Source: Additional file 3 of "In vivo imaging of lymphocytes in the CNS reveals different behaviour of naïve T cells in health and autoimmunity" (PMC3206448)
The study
The authors use two-photon microscopy to film CD4+ T cells in lymph nodes, brain slices and the brain stem of living, anaesthetised mice, with or without experimental autoimmune encephalomyelitis (EAE, a model of multiple sclerosis).

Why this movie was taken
To view naive T cells together with second harmonic generation (SHG), a label-free signal from highly ordered structures such as collagen. RAG1-/- mice received MOG-specific Th17 cells to induce EAE; at peak disease, sorted naive OT-2 T cells (ovalbumin-specific) were injected intravenously, and the brain stem was filmed 12 h later. Single panel. Green is probably the SHG signal (535/50 nm detector) and red probably the naive T cells: the caption says they express EGFP, but the red colour and the related figure suggest tdRFP, so this is unsure. The yellow line with an arrowhead is a cell track drawn by the authors. The clock runs from 0 to 10 min over 11 frames, about 1 min apart. Scale arrows 22 µm.

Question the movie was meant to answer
How do the T cells behave over time, and what spatial relation, if any, do they have to the SHG signal?

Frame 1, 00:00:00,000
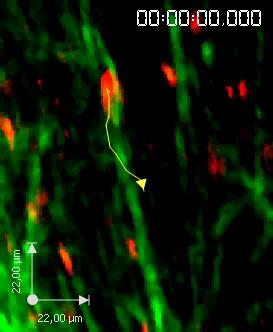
The inflamed brain stem of a mouse with EAE at peak disease now hosts naive OT-2 CD4+ T cells injected 12 h earlier. The RAG1-/- host makes no lymphocytes of its own; transferred MOG-specific Th17 cells drove the disease and probably opened the tissue to newcomers. OT-2 cells recognise ovalbumin, absent here, so myelin antigen should not arrest them. The test is whether they can crawl without their antigen and whether ordered matrix guides them. In lymph nodes, naive T cells migrate along a stromal fibre network; healthy brain parenchyma has little fibrillar collagen, which lies mostly in meninges and vessel walls.

At time zero, long, roughly parallel SHG strands, some branching, run through the field, probably collagen, though SHG alone cannot identify the protein or its location relative to vessels. The tracked cell, about 18 µm long, lies against one strand, elongated along it, as a polarised, crawling T cell would be. Overlapping signal suggests close apposition, but contact is unproven at this axial resolution. Several smaller elongated cells also lie beside strands, while other bodies sit apart; dim fragments may be debris or out-of-plane cells. The authors' track predicts about 40 µm of travel near this strand; one frame shows no motion yet.

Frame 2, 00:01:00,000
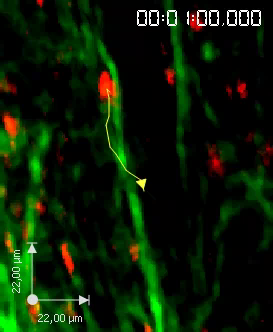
The tracked T cell has not started down its path. Instead it draws in, shortening from about 18 to 11-12 µm, while its centre moves only 1-2 µm, slightly against the later direction of travel. It stays beside the same SHG strand. Crawling T cells elsewhere alternate between extension and contraction, so this is probably actomyosin retracting a protrusion during a pause, although part of the cell leaving the focal plane would look similar. The strands themselves change slightly in outline and brightness, so shifts this small could be tissue or focus movement.

Behaviour is mixed across the field. The elongated cell near the lower end of this strand and the cells away from it largely hold position. At a neighbouring strand, a pair of cells is rearranged: one is now compact, and another signal lies about 6-7 µm further along. That would suit active crawling, but with a one-minute gap their identities are uncertain. Guidance by the strands is still untested.

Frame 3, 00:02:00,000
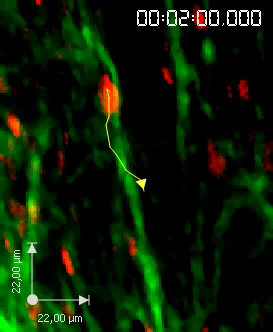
The tracked T cell now re-extends and starts down its path, as expected of a crawling cell after a contraction. It lengthens from about 11-12 to 15-16 µm. Its front advances roughly 5 µm along the strand while its rear follows by only 1-2 µm, so its centre moves about 4 µm. Actin-driven protrusion at the front probably leads, with the rear still to be pulled up. This supports the earlier reading of a pause, though tilting back into the focal plane could add to the lengthening. The speed is below the roughly 10 µm/min typical of naive T cells in lymph nodes.

The cell's flank overlaps more of the SHG signal, consistent with crawling along the strand, but one step does not show guidance. The large cells away from strands barely shift, and the cell further down this strand moves about 2 µm the opposite way, arguing against uniform drift. At the neighbouring strand, T-cell signal now overlaps SHG, perhaps from the compact cell seen earlier.

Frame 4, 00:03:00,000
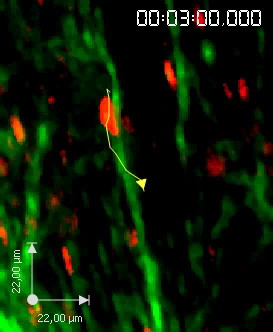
The tracked T cell now crawls as a whole, with its centre moving about 8 µm in this minute, twice the previous step and near the roughly 10 µm/min typical of naive T cells in lymph nodes. Front and rear advance almost equally, so it keeps its length of about 15 µm. Protrusion and rear retraction are probably now coupled, rather than the rear simply catching up. Its front narrows and turns with the strand, with its flank still beside the SHG signal. That fits contact guidance, but a shared tissue channel could also steer it.

A dim T-cell signal appears across the strand from its front, either another cell entering focus or part of this one reaching over.

Other cells do not share this movement: the cell further down the strand shifts another 2-3 µm the opposite way, and several others barely move. At the opposite strand, a cell lengthens and brightens in place, but the curved SHG structure fragments, so focus has probably changed.

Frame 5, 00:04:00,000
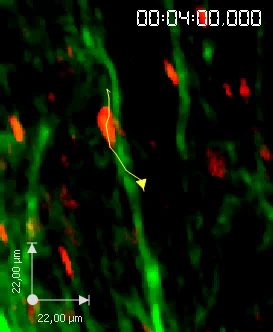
The tracked T cell keeps crawling but slows, its centre advancing about 4 µm this minute, half the previous step. Front and rear move by nearly the same amount and it stays about 15-16 µm long, so protrusion and rear retraction probably remain coupled; this is not the shortening seen during the earlier pause. Speed that varies from minute to minute is typical of T cells in tissue.

The cell still runs alongside the SHG strand, but its body has moved about 1 µm away and overlaps less of that signal. Its path therefore follows the strand without needing close apposition all along its flank, which slightly weakens strict contact guidance. The dim T-cell signal beside it now overlaps the strand, and could be a second cell or a side process.

The cell further down the strand fades, probably leaving focus, as SHG patterns elsewhere also shift. Several bright elongated cells stay in place, one of them against its own strand, so lying beside SHG does not by itself imply movement.

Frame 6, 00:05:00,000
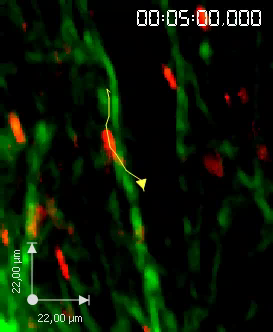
The tracked T cell speeds up again, its centre advancing about 8 µm this minute, so the slower step before was a brief lull rather than an arrest. Rear and front both move about 7-9 µm, keeping the cell near 14-16 µm long, while its body slims from about 6-7 to 4-5 µm. A T cell streamlining through a narrow space would thin like this, but its visible area also falls by about a third and it dims, so part of it has probably left the focal plane.

Its tapered front now bends with the strand and overlaps the SHG signal, so the earlier gap was temporary. In its wake, a short SHG segment brightens parallel to the strand, on the flank the cell has just vacated. The cell may therefore have run in a lane with SHG on both sides, which fits a tissue channel as well as guidance by the strand. The dim signal beside the cell is no longer separate; it may have been a process now merged with the front.

T-cell signal reappears further down this strand and grows at the neighbouring one, through movement or focus. Other elongated cells shift only 1-2 µm and the SHG pattern moves 1 µm or less, so the tracked cell's advance is not tissue drift.

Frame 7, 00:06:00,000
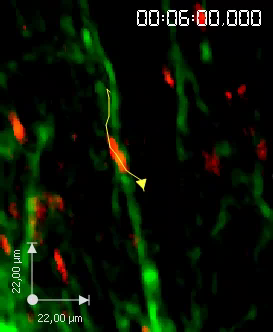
The tracked T cell slows again but does not stop: its centre advances about 4-5 µm, after roughly 8 µm the minute before. Front and rear move by similar amounts and it stays about 14-15 µm long, so this is slower coupled crawling rather than the contraction seen at the first pause. Since it set off, it has averaged about 5-6 µm/min.

Its body now fills the place where its dim, tapered front lay and has turned to the strand's angle, overlapping SHG along much of its length. The leading edge thus probably chose the path and the body followed, which strengthens the case for guidance, although a space beside the strand could do the same. The authors' track soon leaves the strand, a useful test.

At the neighbouring strand, the irregular T-cell signal is rearranged, with a side arm drawn closer, through crawling or refocusing. A rounded cell away from the large strands becomes jagged in place, perhaps extending short protrusions without travelling.

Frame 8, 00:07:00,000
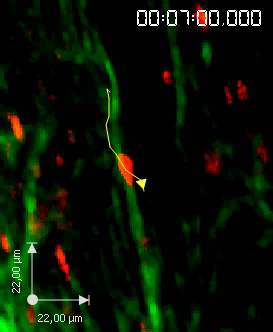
The tracked T cell keeps crawling, its centre advancing about 6 µm. Its rear covers slightly more ground than its front, so it shortens a little, to about 13 µm, and broadens from about 4 to 5-6 µm. Rear retraction is probably catching up without a stop, although refocusing could also widen and brighten the cell.

The cell is also crossing the line of the SHG strand. It set out along one flank, and its centre has now passed the strand's midline by about 1 µm, with one edge projecting beyond the opposite flank. More than half of the body still overlaps the SHG signal, so the change of sides is under way rather than complete. In projection it probably passes over or under the strand, so the strand does not act as a one-sided rail; whether it is a physical barrier cannot be judged without depth. Guidance still fits, but looser than fixed adhesion to one face.

Elsewhere, a small cell beside another strand rounds up in place, and the large elongated cells hold position. At the neighbouring strand, T-cell signal breaks into dimmer pieces as SHG patterns also shift, so focus change is likely.

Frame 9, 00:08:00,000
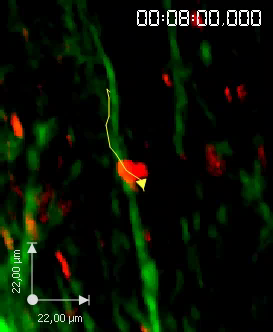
The tracked T cell nearly halts its travel along the strand and appears to spread sideways, as a crawling T cell may do when choosing a new direction. Its centre advances only 2-3 µm, against about 6 µm the minute before, while a broad lobe reaches 5-6 µm off the strand, widening the cell to about 11-12 µm. A dimmer tip still points along the strand, so the cell is probably testing two fronts before one wins. However, its visible area grows by 60-70% in this minute, back to its size in the early frames. Flattening could do that, but so could the rest of the cell returning to focus, or a second cell entering focus beside it.

The body still overlaps SHG while the lobe carries almost none, although the lobe's T-cell signal is strong. The overlap under the body is therefore unlikely to be T-cell fluorescence leaking into the SHG channel. If the body follows the lobe, the strand does not confine this cell.

The rounded cell away from the large strands elongates to about 12 µm almost in place, while the large elongated cells hold position. The fragmented signal at the neighbouring strand is rearranged again, with some of it gathering on the SHG, but focus could explain that.

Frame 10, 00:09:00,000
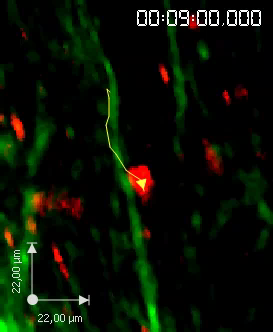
The tracked T cell resolves its sideways spread by following the lobe: its body gathers into one mass beside the SHG strand and its centre advances about 5 µm, obliquely away from it. Only its near edge still overlaps SHG, and the dimmer tip that lay along the strand is gone. The off-strand front has probably won and the rest been pulled after it. One coherent body also makes a second cell less likely, though not excluded. The cell has thus followed the strand for several minutes without being held to it; whether the strand itself steered it is not shown. A new dim tip points roughly parallel to the strand, so its orientation may still influence the cell.

At the neighbouring strand, fragmented T-cell signal becomes a jagged band about 20 µm long, reaching across the tissue from the SHG. This could be several cells or one stretching, but its streaked outline suggests motion during scanning or refocusing.

The elongated cell below it lengthens from about 12 to 15 µm and thins midway without clearly travelling, while the small cell further down the tracked cell's strand stays put.

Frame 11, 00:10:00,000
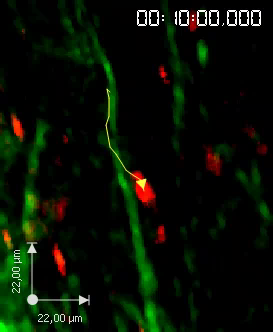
The tracked T cell settles into a new lane beside the strand instead of continuing away from it. Its centre advances only about 3 µm, but the cell narrows from about 9 to 6 µm and realigns parallel to the strand, its front where the dim tip had pointed. That tip probably became the new leading edge. A gap of only 1-1.5 µm now separates cell from SHG, close to what this image resolves, so fine processes could still reach the strand. Parallel alignment without visible overlap fits a tissue channel or unseen matrix sharing the strand's direction. Unseen fibres are a real possibility: over the film the total SHG signal has fallen by almost half, and the fine mesh between strands by more. As SHG does not bleach like a dye, focus or light delivery has probably changed.

The small cell further down the strand appears larger and about 5 µm off it, through crawling or a different cell entering focus. The jagged band at the neighbouring strand shrinks, consistent with refocusing, while several elongated cells hold position.

Overall, the tracked cell covered about 45 µm of path and 40 µm net, roughly 4.5 µm/min, mostly beside SHG. Motility without its cognate antigen is supported; guidance is suggested, but one cell cannot prove it.

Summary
In the inflamed brain stem, one naive OT-2 T cell crawls beside an SHG-positive strand, probably collagen, while most other labelled cells stay near their positions. It starts elongated against the strand, shortens at 1 min without advancing, then re-extends and sets off at 2 min. From 3 to 7 min its front and rear advance together at about 3 to 8 µm/min, probably through coupled actin protrusion and actomyosin retraction, and its path bends with the strand. Between 5 and 8 min it comes to overlap the strand and shifts across its midline. At 8 min it appears to spread sideways; by 9 min its body has followed the lobe off the strand, and by 10 min it lies parallel to the strand across a gap of 1–1.5 µm. It covers about 45 µm of path and 40 µm net, averaging 4–5 µm/min, slower than the more than 10 µm/min typical of T cells in lymph nodes (PMC4865483). Several elongated cells, with or without a strand alongside, hardly travel, and the SHG pattern shifts by only about 1.5 µm, so the advance is not tissue drift. Focus or light delivery does change: total SHG signal falls by almost half over the film, most in the fine mesh.

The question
Partly answered. Naive T cells can migrate in EAE brain stem without their cognate antigen being supplied: the tracked cell moves steadily once it sets off, with changing speed and shape (2, 3, 5, 8 and 10 min). Behaviour is mixed, since most others stay nearly still. The tracked cell runs along the SHG strand, and its path bends with it (3–7 min), which suggests guidance. However, it crosses the strand's line, lies just off it by 10 min and remains parallel, so continuous overlap with visible SHG is not required. The overlap seen earlier is unlikely to be only fluorescence leaking between channels, because the brightly labelled lobe off the strand gives almost no SHG signal (8–9 min). Physical contact, the identity of the SHG material and cause versus shared tissue architecture remain unproven, because this is essentially one tracked cell in one view.

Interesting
The tracked cell crosses into a dark lane between two SHG strands (8–10 min), and earlier leaves a short SHG segment on its other flank (5 min). The strands could belong to a vessel wall or border a perivascular space. Alternatively, they could be fibres formed during inflammation: in infected mouse brain, SHG marks both vessels and thin fibres beyond them, and such parenchymal SHG is also reported in EAE (PMC7907143). Confidence is low, and fading SHG makes the lane's darkness less certain. Intravenous dextran with laminin or endothelial labelling and three-dimensional imaging would test it.

Stationary elongated cells share the strands' orientation, including one lying off the large strands beside the scale bar (0–10 min). They might be paused T cells shaped by tissue channels, or autofluorescent phagocytes. One at the field's edge stays brighter in the SHG channel than its surroundings from 2 min on, which could be autofluorescence or matrix in the same line of view. The alignment is fairly clear; its cause is not. Spectral controls, mice without transferred OT-2 cells and longer filming would distinguish these.

The cell broadens before turning off the strand (8 min), then realigns (9–10 min). This could be competition between two fronts, but its visible area shrinks by a third at 5 min and rebounds by 60–70% at 8 min, so refocusing contributes to the apparent spread or an overlapping second cell mimics it; confidence is low to moderate. Faster z-stacks with an F-actin reporter would resolve it, and integrin blockade would show whether adhesion contributes.

